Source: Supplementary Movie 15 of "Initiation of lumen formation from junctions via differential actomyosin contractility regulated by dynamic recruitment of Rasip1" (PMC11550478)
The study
The authors film endothelial cells of living, anaesthetised zebrafish embryos while the dorsal longitudinal anastomotic vessel (DLAV) forms. They ask how cell-cell junctions and the apical (future lumen-facing) membrane between them become separate compartments, and what Rasip1, a vascular regulator of Rho GTPase signalling, does there.

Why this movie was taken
It follows Rasip1 alongside junctions that change shape. Cdh5-Venus (green) marks VE-cadherin at endothelial junctions; Rasip1-Scarlet-I (magenta) reports tagged Rasip1. No mutation or drug is mentioned for this movie. Three stacked panels show the same field: merge (top), Cdh5 alone (middle), Rasip1 alone (bottom). Arrows in the first frame are labelled "contracting regions". Confocal imaging began at 32 hours post-fertilisation; the printed clock runs from 0 to 1575 s, about 35 s per distinct frame if evenly spaced. No scale bar is visible in the frames supplied.

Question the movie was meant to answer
Where is Rasip1 relative to the junctions and the area they enclose, and does its distribution change as these regions change shape?

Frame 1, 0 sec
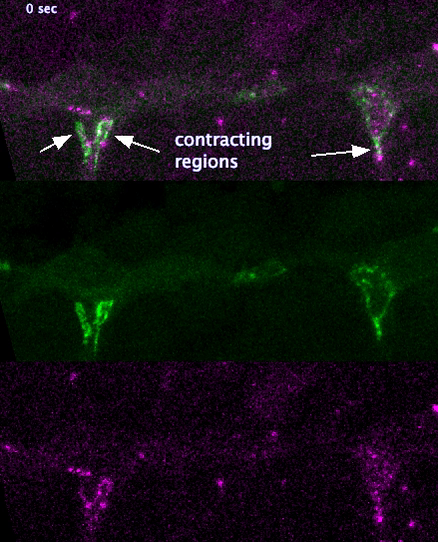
Endothelial cells at the tops of neighbouring intersegmental vessels are joining into the DLAV, the vessel that will run along the dorsal trunk. In this process, known from earlier work, sprouting cells touch, VE-cadherin assembles at the contact, and the junction opens into a ring. The membrane enclosed by the ring becomes apical and will line the lumen. Rasip1, an effector of the small GTPase Rap1, is thought to restrain RhoA-driven actomyosin tension through partners such as ArhGAP29. In fixed embryos near this stage Rasip1 was seen only on the enclosed apical membrane, and on junctions later (PMC8380458). The experiment asks which of these it occupies in living cells, and whether it redistributes as the junctions change shape.

The contacts are already past the single-spot stage. Cdh5 outlines two narrow loops converging in a V at one vessel top and a broad triangular ring tapering to a stalk at another. A small contact between them has two bright Cdh5 spots at one end and a faint oval outline at the other. Rasip1 fills the triangular ring as a diffuse, speckled pool, consistent with apical membrane, but is several times denser in the stalk, where it overlaps tightly apposed Cdh5. In the V it follows both arms as puncta, too tightly packed to assign to junction or enclosed membrane. Isolated spots away from Cdh5 may be vesicles or background. The arrows mark the arms and the stalk as contracting, but one frame cannot show contraction.

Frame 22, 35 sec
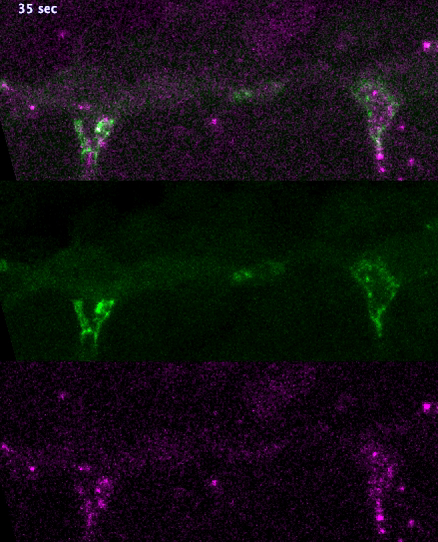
The junctions at the V-shaped vessel top are remodelling within tens of seconds, while the triangular ring largely holds its shape. In the V, Cdh5 in one arm has gathered into a shorter, brighter loop around a small gap, and the other arm looks thinner. A Cdh5 strand now crosses between the arms near their convergence. Actomyosin pulling on the junctions could draw VE-cadherin together this way, but actin is not labelled, and a slight tilt or focus shift could also expose a strand already there. One step does not establish contraction.

Rasip1 remains in both places. Below the new strand it lies between the two Cdh5 lines rather than on them, which favours enclosed, probably apical membrane there. In the triangular ring it still fills the interior and continues as puncta down the narrowing stalk, with one now clearer beyond the bright spot. The row of puncta above the V has shortened, so those are probably mobile or short-lived.

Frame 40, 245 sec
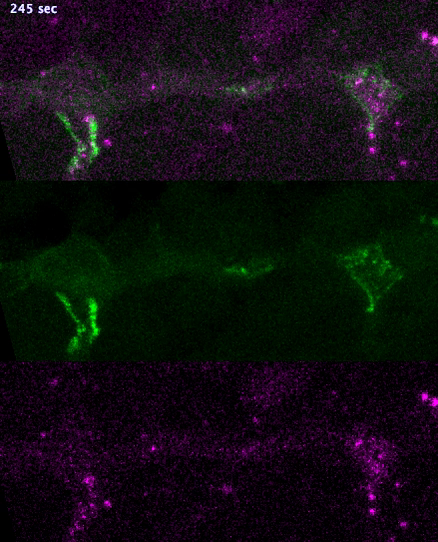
The junctions are closing at both arrowed sites, as expected if tension draws small enclosed areas shut. In the V, Cdh5 in the looped arm loses its gap within the first minute or so and ends as a dense, straight band; the other arm becomes a thin line. The cross-strand lasted several time points, so it was probably a real junction, but it no longer clearly spans the arms. In the triangular ring, the waist pinches at about 70–105 s, briefly giving two lobes, then reopens. Its stalk shortens and the tip withdraws toward the ring by roughly a quarter to a third of the ring's starting length, leaving the ring broader and shorter. Actomyosin could drive these closures, though a junction turning edge-on would look similar.

Rasip1 behaves differently at the two sites. In the shortening stalk it stays about three times denser than inside the ring at most time points and overlaps Cdh5, with puncta persisting beyond the Cdh5 tip. In the upper arms of the V it dips by about a quarter by 210–245 s, leaving a cluster at the closed band's upper end and speckles between the junctions below. Closing loops therefore do not all gather Rasip1 at once.

The contact between them opens into a clear oval ring at about 105 s, then narrows without fully closing, with only weak Rasip1.

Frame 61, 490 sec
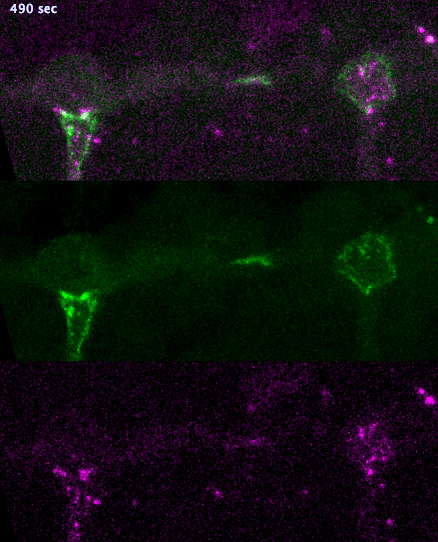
The V-shaped junctions are reorganising into one enclosed compartment rather than simply collapsing. By about 350–420 s both arms shorten toward the convergence while Cdh5 splits into two separated lines below; by 490 s a Cdh5 line joins the top, closing a funnel-shaped ring. Junctional tension and merging of neighbouring contacts could produce this, although rotation into view may contribute.

Rasip1 accumulates along the shortening arms. It overlaps Cdh5 there and roughly doubles by 350–420 s, while Cdh5 itself does not brighten, so simple crowding of the junction does not explain the rise. Rasip1 could be recruited to restrain RhoA, or could lie on compressed apical membrane that cannot be resolved from its junctions. By 490 s its level on the junctions has fallen back, leaving concentrations at the ring's two upper corners and puncta scattered inside.

The middle contact reopens as a small oval, then flattens to a line. Its Rasip1 is still weak, but denser than when the ring was open, as if the same small pool were packed into less space. The triangular ring rounds up as its Cdh5 stalk shortens to a small knob; Rasip1 stays inside, with a bright spot at the retracted tip, while most stalk puncta disappear and stalk Rasip1 falls to the level inside the ring.

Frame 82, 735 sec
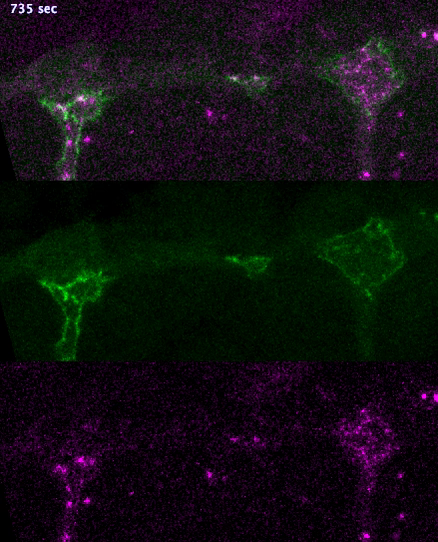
The endothelial contacts now shift from closing to opening: enclosed area grows at all three sites. The round ring expands steadily into a larger diamond with drawn-out corners, reversing its earlier rounding. Its Rasip1 goes from a few bright clumps to fine speckles across the interior by 700 s, as expected if an apical pool spreads over growing membrane. Rasip1 also continues faintly into the stalk, where Cdh5 is barely detectable.

In the funnel, the upper junction bows downward and its corners pull apart sideways. Rasip1 overlaps Cdh5 along this edge, especially around 560 s. A side loop then becomes clear by 700–735 s, while the lower part narrows to two parallel Cdh5 lines with Rasip1 puncta between them. Rasip1 stays concentrated at the pinch point and the loop's upper edge.

The middle patch stays a line until about 630 s, then one end opens into a small ring; Rasip1 sits mainly along its upper edge, including the still-closed end, rather than filling it. Rasip1 is therefore both apical and junction-associated, probably enriched where junctions are tightly apposed, although unresolved membrane folds remain possible.

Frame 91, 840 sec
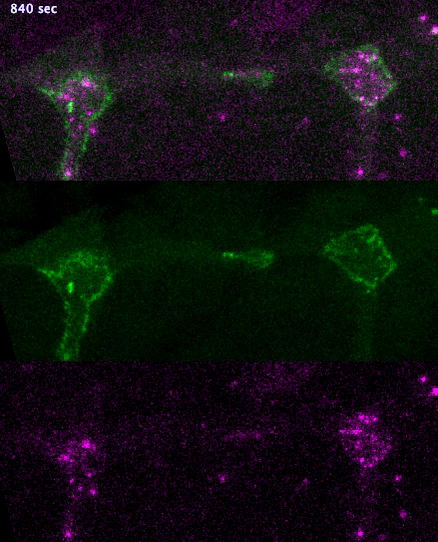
The endothelial junctions at the funnel-shaped vessel top are fusing two small compartments into one larger one. The Cdh5 partition between the side loop and the lower channel breaks up: by 805 s a bright knot remains, and by 840 s only a short bar sits inside a rounded ring that opens into the channel below. The upper junction, which had bowed downward, now domes upward and its Cdh5 becomes more diffuse. Disassembly of the shared contact would join the apical membranes this way, and the bar is probably a compacted junction remnant, although it could lie above or below the ring.

Rasip1 is not enriched on that Cdh5-rich bar. It lies mostly inside the ring, clustered beneath the dome, with puncta down the channel. So dense VE-cadherin alone does not recruit it.

The diamond reverses its expansion and becomes more compact, while its Rasip1 regroups from fine speckles into brighter clumps, as if a similar pool occupied less membrane. Stalk Rasip1 fades. The middle ring narrows again, keeping faint, linear Rasip1.

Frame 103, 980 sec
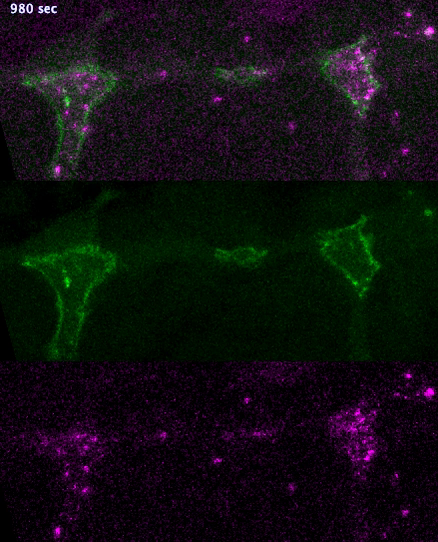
The endothelial junctions at the funnel are now stretching the merged compartment along the future DLAV. The domed Cdh5 edge flattens as its two corners move apart, and by 980 s the channel below has widened, leaving one continuous trumpet-shaped enclosure. The Cdh5 bar persists throughout, so if it is a junction remnant, it is being dismantled slowly. Rasip1 clusters beneath the former dome give way to finer speckles reaching toward the corners, while channel puncta remain between the junctions. Average Rasip1 density inside barely changes, so the pool is mainly redistributing within the compartment rather than thinning out.

The diamond narrows into a kite: its side away from the funnel bows inward and its upper and lower corners draw out, consistent with uneven junctional tension. Rasip1 still fills it but brightens near the lower part of that side, supporting local enrichment beside a contracting edge.

The middle patch shortens until about 910 s, then reopens as a longer, narrow ring. Rasip1 favours its upper edge and the end nearer the kite. Above the funnel, a faint Cdh5-labelled protrusion lengthens, probably exploratory.

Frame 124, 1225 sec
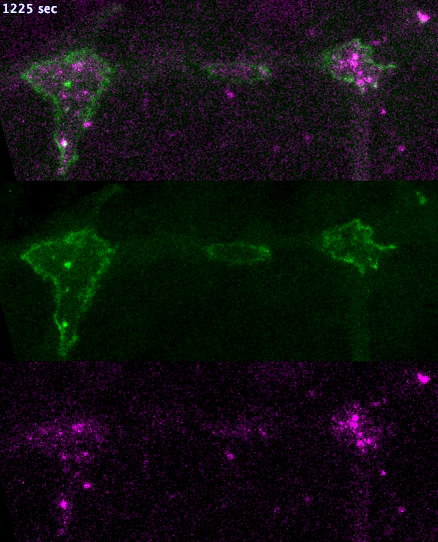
The endothelial compartments are diverging: the kite contracts while the middle ring opens. The kite's stalk-side tip retracts and its outline becomes scalloped, with Cdh5 spikes, including one pointing away from the funnel by 1190 s. Uneven actomyosin pulling could crumple the junction this way, though the spikes may be junctional protrusions. Its Rasip1 gathers into bright clumps in the interior rather than along the Cdh5 edge, so contraction here probably compacts an apical pool, and edge enrichment is not the rule. The stalk keeps only a faint, steady Cdh5 haze with weak diffuse Rasip1.

The middle patch becomes a smooth, elongated ring. Its Rasip1 changes from a line on the upper edge to a weak haze inside, consistent with enrichment at apposed junctions giving way to an apical distribution.

In the funnel, the upper edge peaks again while the channel's Cdh5 lines converge on a closed tip. The bar compacts into a Rasip1-poor dot, but a Cdh5 spot in the channel overlaps Rasip1, perhaps a junction fold or shared vesicle.

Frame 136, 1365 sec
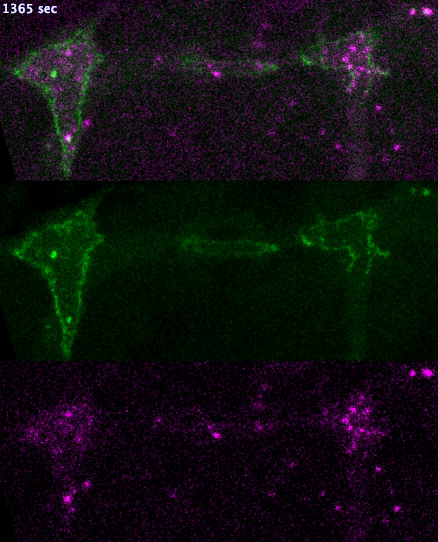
The endothelial compartments are now elongating along the future DLAV, and the kite reverses its contraction. From 1260 s its funnel-facing corner pushes toward the middle ring, which lengthens at both ends, so the gap between their Cdh5 outlines shrinks by about two thirds. Neighbouring rings probably approach this way before joining, but they have not fused here. By 1330 s the kite's stalk-side edge has also opened into two Cdh5 lines running into the stalk, while the outward spike persists.

Rasip1 in the kite loosens from dense clumps into smaller puncta, some lying between the new stalk lines and some along the spike's base. Its density falls by about a quarter as the enclosed area grows by about a quarter, as expected if a fixed pool spreads over more membrane. The extended corner, rich in Cdh5, holds little Rasip1. The middle ring keeps only faint Rasip1 with a few puncta, so stretching does not visibly recruit more.

The funnel's upper edge draws into a peak at the base of the Cdh5 protrusion, and its channel walls straighten, as if under tension. Its Rasip1 clumps, brightest at 1295 s, loosen toward an interior haze by 1365 s. The Cdh5 dot, not enriched in Rasip1, and the double-labelled channel spot both persist, suggesting two distinct, stable structures.

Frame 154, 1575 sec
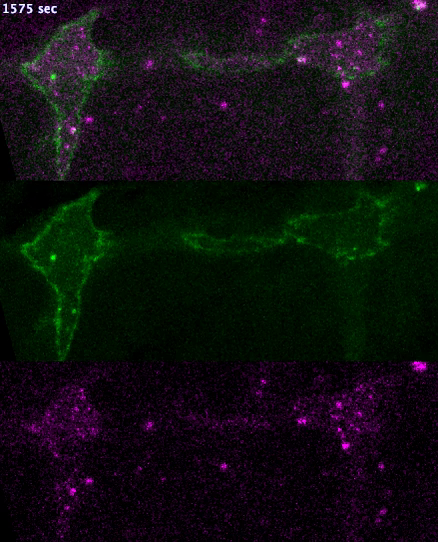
The middle ring and kite make lasting junctional contact, a step toward a continuous DLAV. A faint Cdh5 bridge links them at about 1400 s, a gap reappears at 1435 s, and from about 1470 s they stay joined at a narrow, Cdh5-rich neck. Contact is clear, but a shared lumen is not. A Rasip1 cluster appears at the kite's corner at about 1435 s, overlaps the contact's Cdh5 from 1470 s and brightens to the end. In fixed embryos Rasip1 is missing from the newest contacts and present on larger patches (PMC8380458), so this cluster may mark a maturing contact.

The kite meanwhile opens into a broad compartment: its stalk lines withdraw by about 1505 s and its spike blunts. Its interior Rasip1 thins to about half its density at the kite's smallest size, while the total in the kite barely changes, so a similar pool spreads over more membrane. A few bright puncta remain, including one at the stalk mouth. The middle ring holds a faint Rasip1 haze.

The funnel draws its upper peak along the former protrusion. The upper part of its neighbour-facing edge bows inward, while the lower part pushes a diffuse Cdh5 fringe toward the middle ring by 1575 s, resembling the junction-based lamellipodia that move DLAV junctions (PMC6119192). Its channel widens around persistent Rasip1 puncta, and the Cdh5 dot stays unenriched in Rasip1.

Overall, Rasip1 mostly follows enclosed, probably apical membrane, becoming denser as it contracts and thinner as it expands, with strong transient enrichment where apposed junctions shorten. Whether it drives these shape changes cannot be judged without perturbation.

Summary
Endothelial cells assemble the DLAV by opening, reshaping and joining Cdh5-bounded rings, whose enclosed membrane is expected to become apical and line the lumen. At 0 s, narrow loops form a V at one vessel top, a triangular ring tapers into a stalk at another, and a small, faint oval contact lies between. By 245 s the loops have closed into bands and the stalk is shortening; by 490 s the bands reorganise into a funnel-shaped ring. A side loop and channel then merge as the Cdh5 partition breaks up (about 735–840 s), leaving a larger compartment that spreads along the vessel axis. The triangular ring expands to about 700 s, compacts, crumples by 1225 s, then reopens. The middle contact alternates between line and ring, elongates after 1225 s, touches its neighbour briefly at about 1400 s and stays joined from about 1470 s. Such alternating expansion and constriction is known in DLAV luminal pockets, with myosin enriched at constricting junctions (PMC11564304). Actomyosin tension therefore probably drives the contractions here, but neither actin nor RhoA activity is labelled, and tilt could contribute to some shape changes.

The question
Partly answered. Rasip1 occupies the area enclosed by Cdh5, probably apical membrane: this is clearest in the open rings at 840, 1225 and 1575 s. It is also strongly enriched where apposed junctions shorten. In the stalk it is about three times denser than inside the ring for most of the first 280 s, and on the arms of the V it roughly doubles between 245 and 350–420 s while Cdh5 does not brighten. Its distribution does change. From about 665 s the stalked ring's interior Rasip1 varies inversely with enclosed area: it is densest at 1225 s and about half as dense by 1540 s, with nearly constant total, as expected of a pool compacted and spread with its membrane. The middle contact's weak Rasip1 is likewise densest when it is closed to a line (about 490–600 s). Edge enrichment does not accompany every contraction. Narrow regions cannot separate junctional from compressed apical Rasip1, and without perturbation the movie cannot show whether Rasip1 causes or follows shape change.

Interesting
First, the Cdh5 partition shrinks to a bar (840 s), then a compact dot that persists from 1225 to 1575 s, with no more Rasip1 than its surroundings. Dense VE-cadherin alone therefore does not recruit Rasip1. The dot could be a junction remnant or internalised VE-cadherin. Its persistence is clear; its identity and origin are uncertain. Labelling ZO-1 and endosomes, with photoconverted Cdh5, would help.

Second, neighbouring compartments change area out of step: around 1225 s the stalked ring contracts while the middle ring opens. This suggests local control of tension rather than a tissue-wide pulse. I am moderately confident; volumetric imaging with a myosin reporter and local laser cuts would test it.

Third, the middle ring holds little Rasip1 even when well outlined by Cdh5, yet a Rasip1 cluster builds up at its contact with the neighbouring ring, from about 1435 s, as the contact becomes lasting, and is still brightening at the end. Rasip1 loading may depend on compartment maturity, with local recruitment as contacts mature. The low signal is clear, but depth could contribute. The cluster's persistence over several time points makes a passing vesicle less likely, though not excluded. Longer imaging with an apical marker, and Rasip1 loss, would test both ideas.

